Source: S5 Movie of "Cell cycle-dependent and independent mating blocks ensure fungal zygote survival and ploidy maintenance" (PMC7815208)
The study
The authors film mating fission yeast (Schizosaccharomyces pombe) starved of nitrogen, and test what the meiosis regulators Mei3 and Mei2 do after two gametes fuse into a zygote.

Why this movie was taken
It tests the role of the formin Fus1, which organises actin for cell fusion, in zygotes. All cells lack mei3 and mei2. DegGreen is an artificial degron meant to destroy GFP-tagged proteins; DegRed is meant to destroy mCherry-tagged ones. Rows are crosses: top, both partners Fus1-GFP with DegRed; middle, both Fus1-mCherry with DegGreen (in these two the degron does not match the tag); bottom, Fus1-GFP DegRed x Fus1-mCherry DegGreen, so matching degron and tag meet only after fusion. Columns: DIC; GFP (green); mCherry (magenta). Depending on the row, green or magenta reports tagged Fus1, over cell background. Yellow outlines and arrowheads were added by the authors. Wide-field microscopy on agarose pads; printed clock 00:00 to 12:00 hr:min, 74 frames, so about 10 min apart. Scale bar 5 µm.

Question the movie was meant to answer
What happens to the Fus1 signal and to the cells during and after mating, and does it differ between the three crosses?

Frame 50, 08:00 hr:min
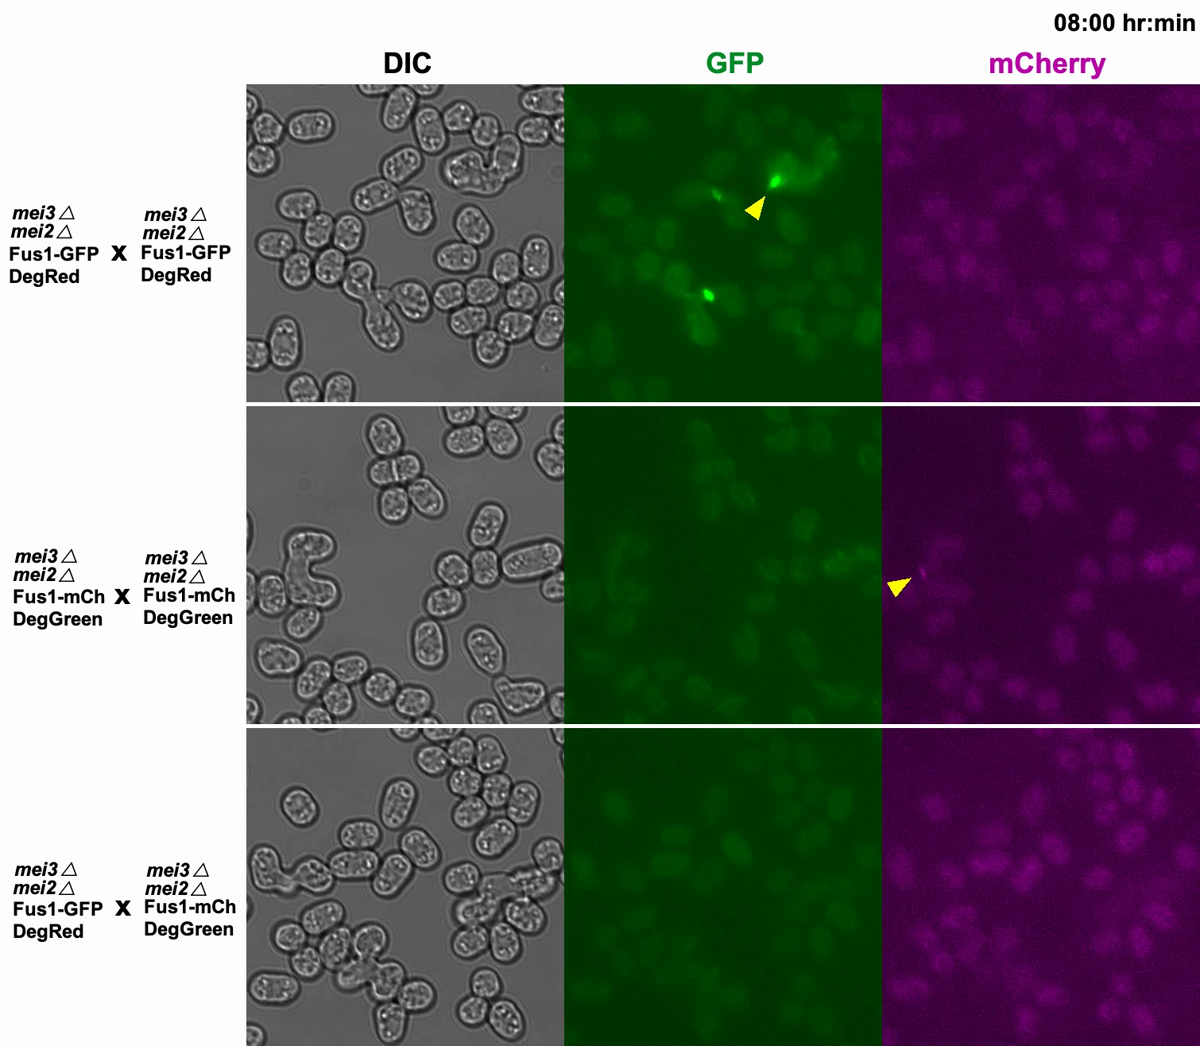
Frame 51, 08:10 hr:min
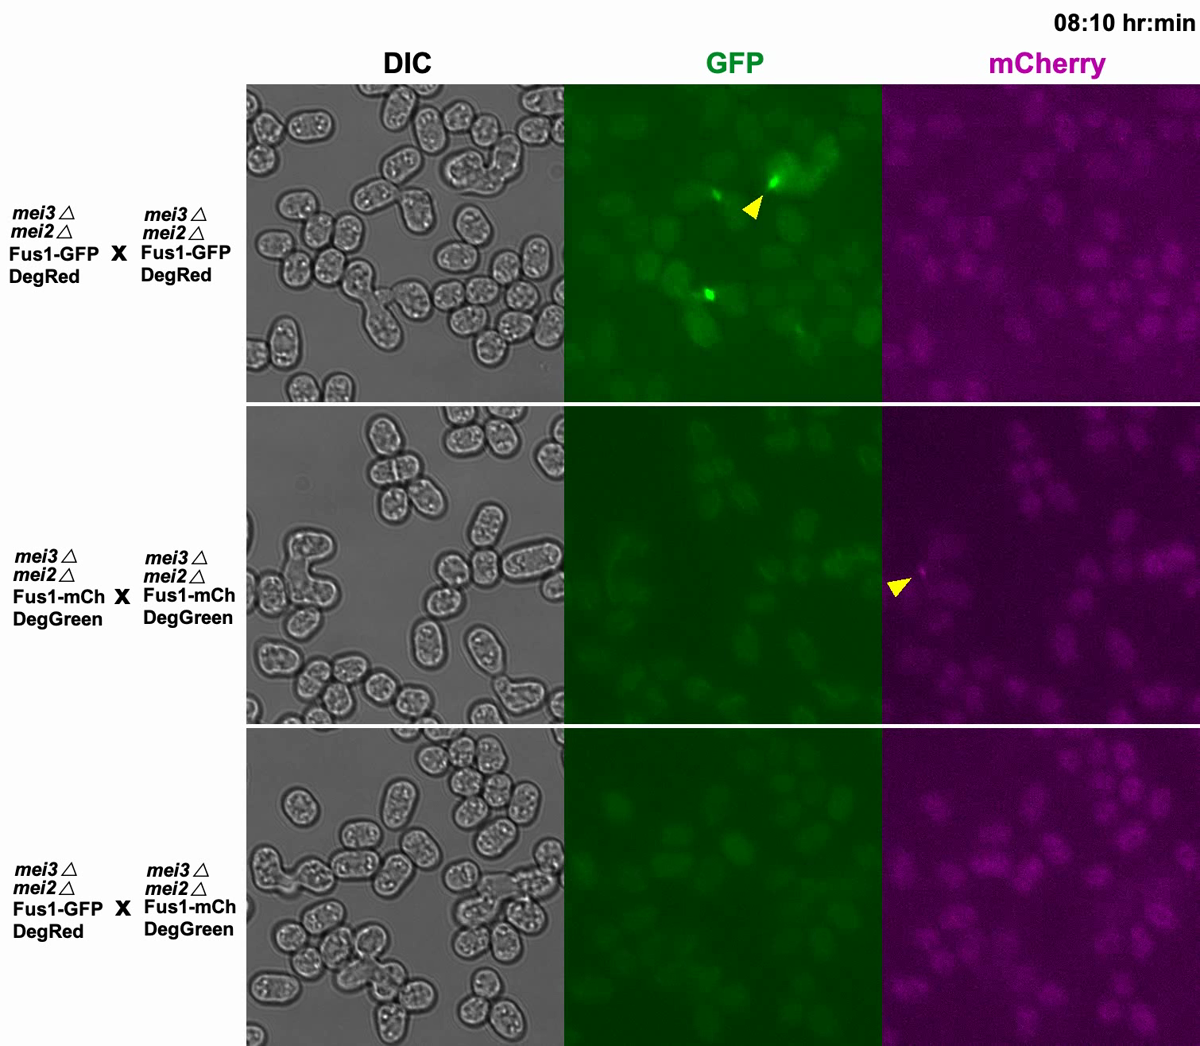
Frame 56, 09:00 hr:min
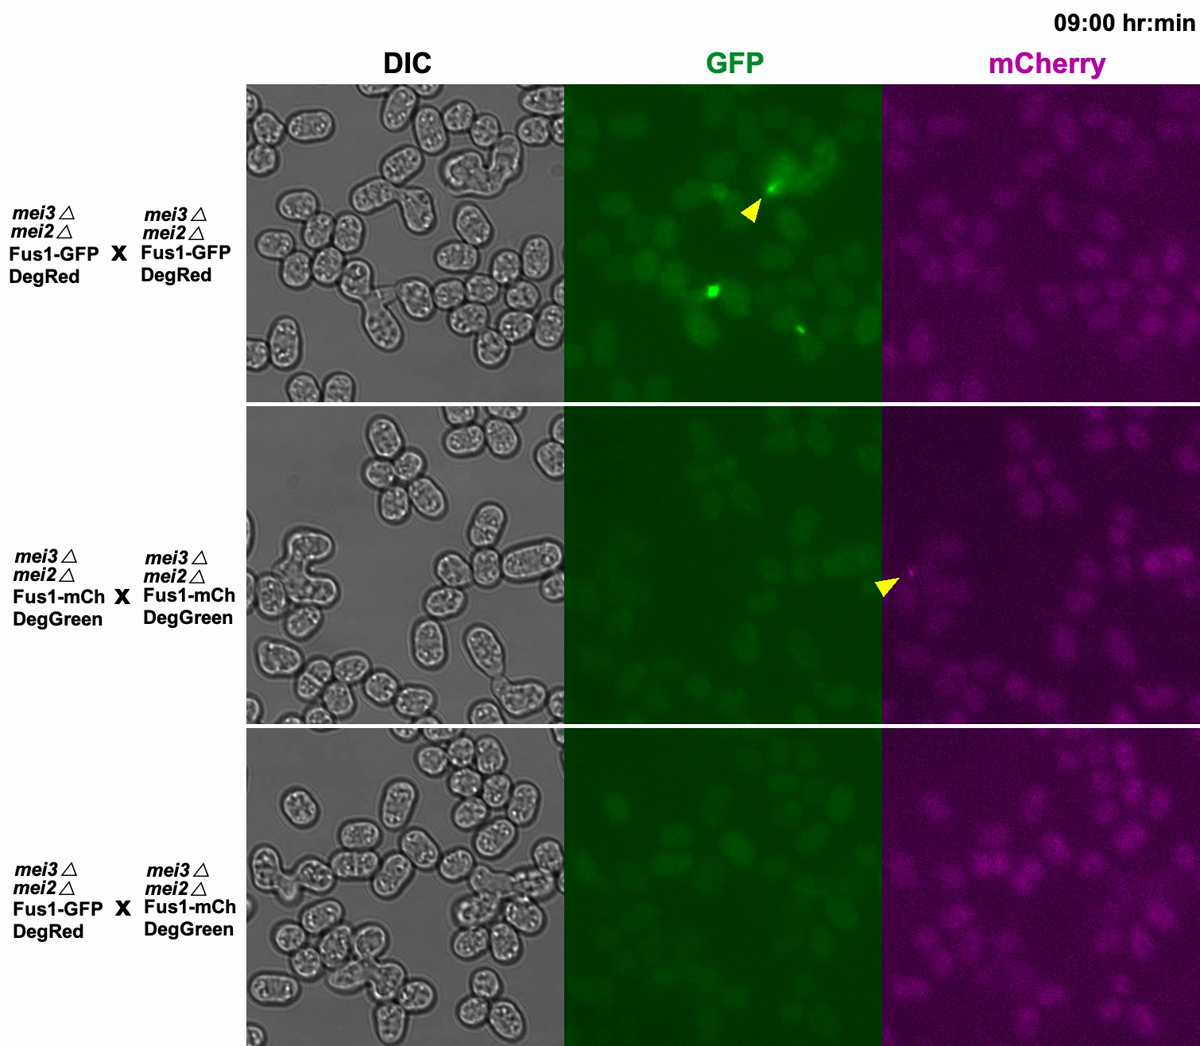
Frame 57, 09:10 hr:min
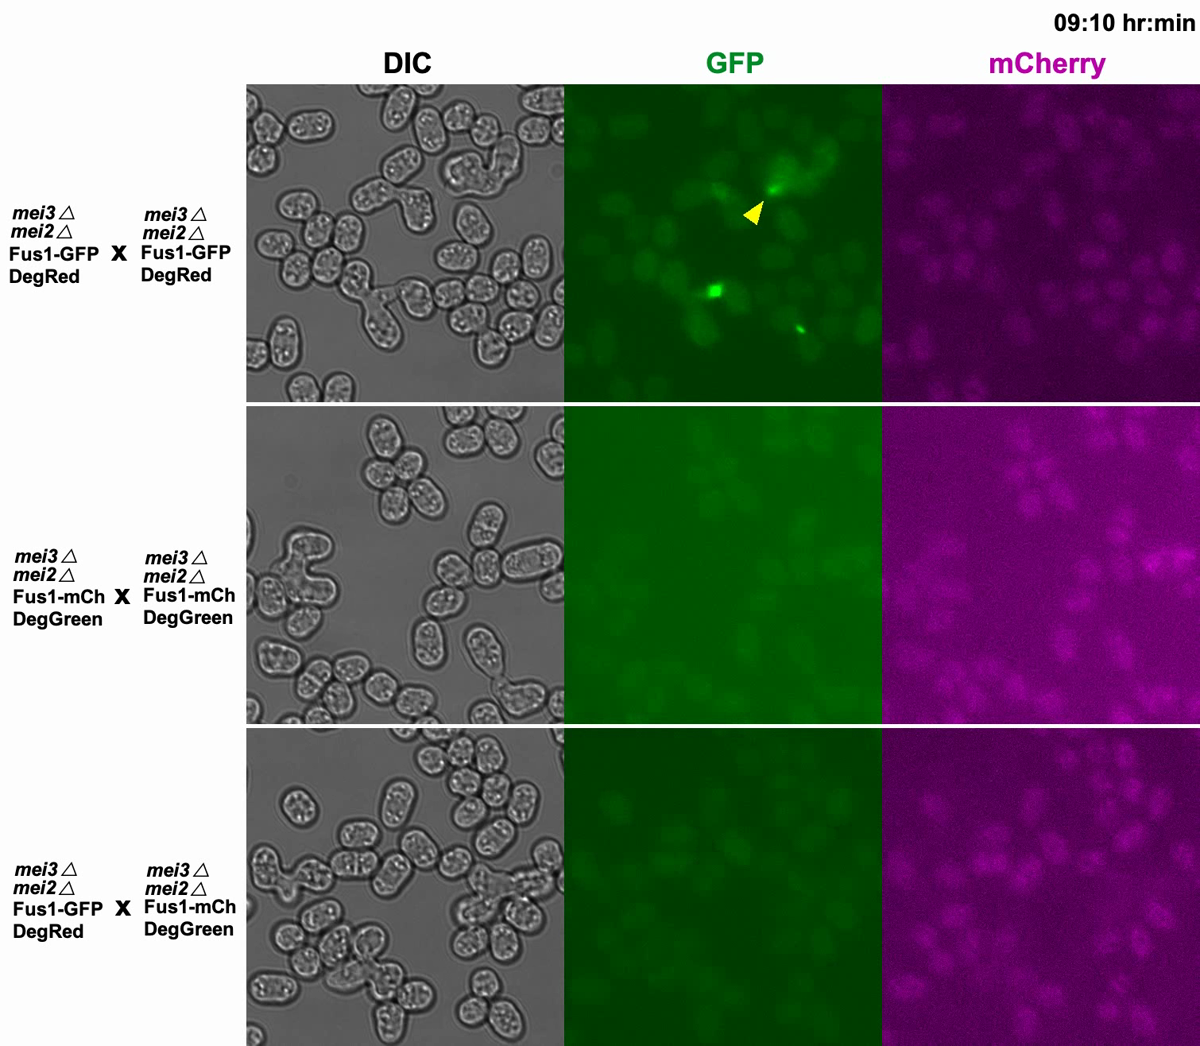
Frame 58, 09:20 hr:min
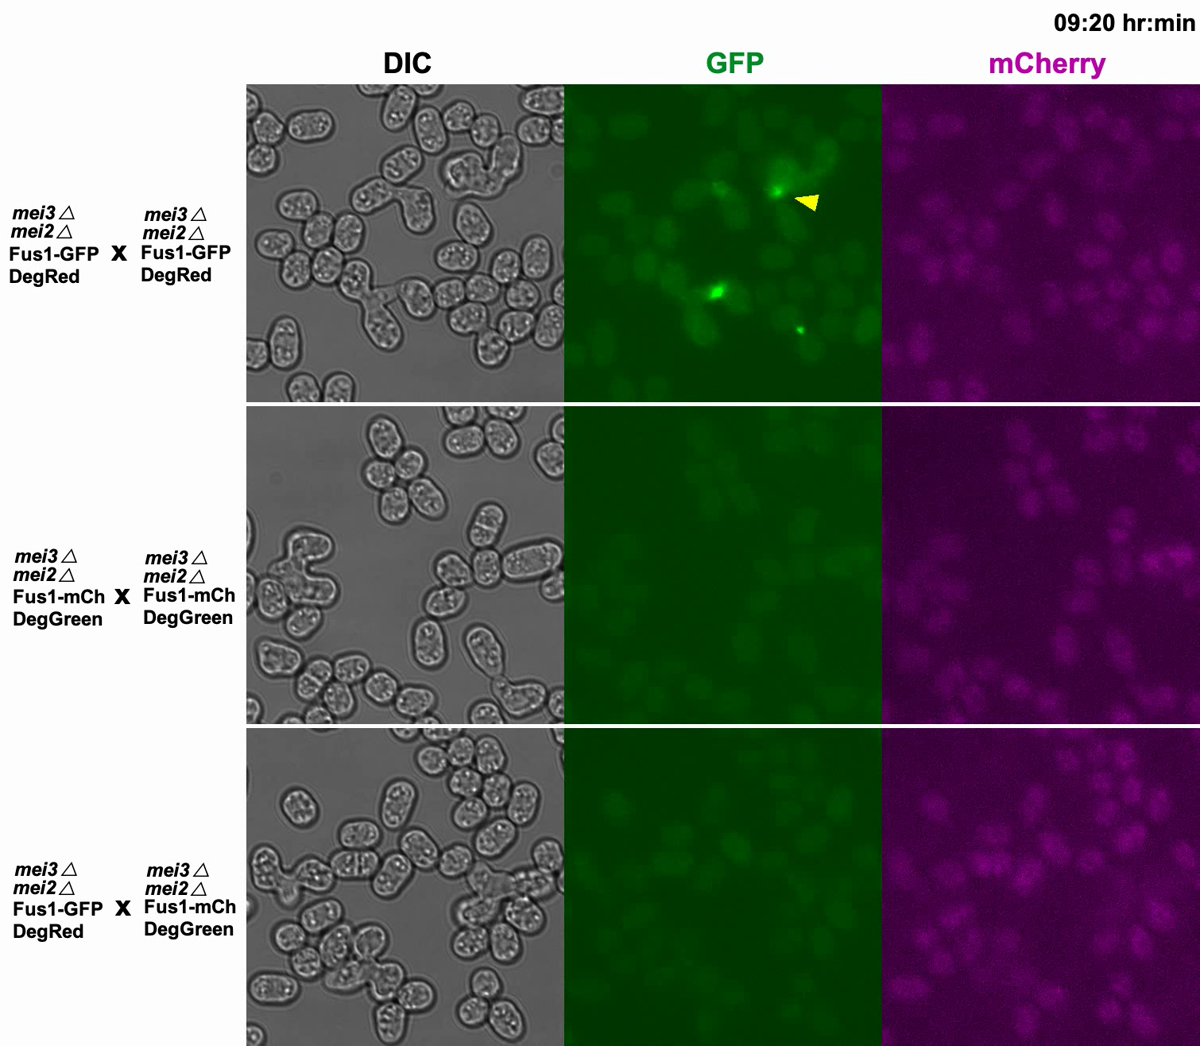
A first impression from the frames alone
Fus1-GFP turns from lying across the re-mating contact to lying along the bridge, then zygote and partner collapse together. Seen: at 08:10 the Fus1-GFP focus is flattened across the contact. By 09:00 it is larger and the third cell's GFP matches the zygote's. By 09:20 it lies lengthwise in the bridge, and it stays bright until 09:50. At 10:00 zygote, bridge and partner turn granular together. Inference: the wall was breached, either by a second fusion that then burst or by digestion at an unsealed contact. The focus reorientation could be an early sign of breach. Alternatively, the partner induced its own Fus1 and the reorientation reflects only bridge growth. The same-tag cross cannot separate these.

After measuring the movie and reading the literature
Zygote probably fuses twice, then bursts
One fission-yeast zygote unable to stop mating probably fused with a third cell about an hour before both died together, while the apparent turning of the bright fusion spot is not a reliable sign of this and looks largely optical.

Zygotes of fission yeast normally stop mating. Without mei3 and mei2 they keep trying, and many burst. The first reader saw one zygote bridge to a third cell, its Fus1-GFP spot turn from crosswise to lengthwise, and all parts collapse together. Was the wall breached by a second fusion or by digestion at an unsealed contact? The decisive test, a dye in one partner only, does not exist here, so mixing is inferred from one event.

The sequence is in the pixels. The spot's long axis is near 130 degrees until 08:10, round at about 08:30, then near 35 degrees until 09:50, while its area grows from about 105 to 190 pixels. At 10:00 zygote, bridge and partner turn granular within one interval.

The turn is not a specific sign of breach. All four spots tracked in this row flip between the same two angles, and only two of four do so near fusion; pair B flips about 100 minutes after fusing, pair C about an hour before. In the top row 145 of 194 detections lie near the two diagonals, 33% expected. Myo52 spots in S4 do the same in mei2 and double mutants, but wild type and mei3 show mainly one diagonal. Lens astigmatism is the likeliest cause, about 70%, but untested.

A second fusion is better supported. Third-cell GFP sat at 0.70 of the zygote's for two hours, then rose to 0.88 between 08:40 and 09:00, in six of six region choices. Nearby medium did not brighten. Against this, the zygote's own 10% fall is no larger than the neighbours' 5% and 13%, so I cannot show that it lost what the partner gained. The ratio also rose at two of two first fusions measured, but in zygote A it drifted back within an hour, so it is a noisy marker. Cells touching the trio kept their texture, two of two. I put second fusion at about 70%, the partner making its own Fus1 at about 18%. Whether Fus1 caused the death is untested.

The source paper reports refertilization and Fus1-dependent lysis in these zygotes and scores only the first event. Fig 2F appears to show this trio before and after collapse, not outlined; S2 Fig was also checked. What is left as new is only the order, probable refertilization then joint death, in one trio, with none found in four other movies viewed by eye. Low interest: a caution about spot shape, and one probable case.

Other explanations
(a) Third cell induced its own Fus1-GFP with no fusion: explains the rise, and the zygote's fall does not exclude it; against it are the speed, the levelling near the zygote's value and the joint death. About 18%.
(b) Wall digested at an unsealed contact, killing both without earlier mixing: explains joint death, not the GFP step an hour before unless combined with (a). About 12% (overlaps a). It may still be the final cause of death after fusion.
(c) Halo from the brightening focus: medium at equal distance did not rise. Under 5%.
(d) Reorientation as a true early sign of breach: trio and A flip near fusion, B and C do not. About 10%.
(e) Bridge growth turning the focus: does not explain the same angles in other pairs. About 5%.

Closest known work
Nearest: PMC7815208 (opened): same movie; refertilization, persistent Fus1 and Fus1-dependent lysis reported. Left as new: only the order, probable second fusion then joint death, in one trio.
PMC9671092 (opened, passages): Fus1 without its disordered region makes a wide focus and pairs lyse during fusion attempts; differs in being gamete pairs with mutant Fus1; measures width, not angle.
PMC5409535 (opened, passages): screen with classes for promiscuous cells that mate or try to mate with several partners and for dead cells perhaps from deregulated fusion; no joint lysis in the passages read.
PMC12363806 (abstract in search only): budding yeast cell-wall integrity signalling is lowered at mating contacts.
Refertilization is credited in PMC7815208 to its ref 4, which my search did not return, so it was not checked.

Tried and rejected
Focus turn as a breach marker: rejected. Halo as source of the third-cell rise: rejected. Saturation as cause of the flip: the display is saturated before and after it, though true peak shape is unreadable. Matched loss from the zygote as proof of mixing: dropped, since neighbours fell by a similar amount. Background jump at f51: left out of the robustness test. Joint collapse elsewhere: looked for by eye in S11, S4, S1, S12, none found; zygotes in S11 and the middle row lysed while touching cells kept their normal look. Fusion times of B and C rest on focus dispersal and neck shape by eye; their GFP mixing was not measured.

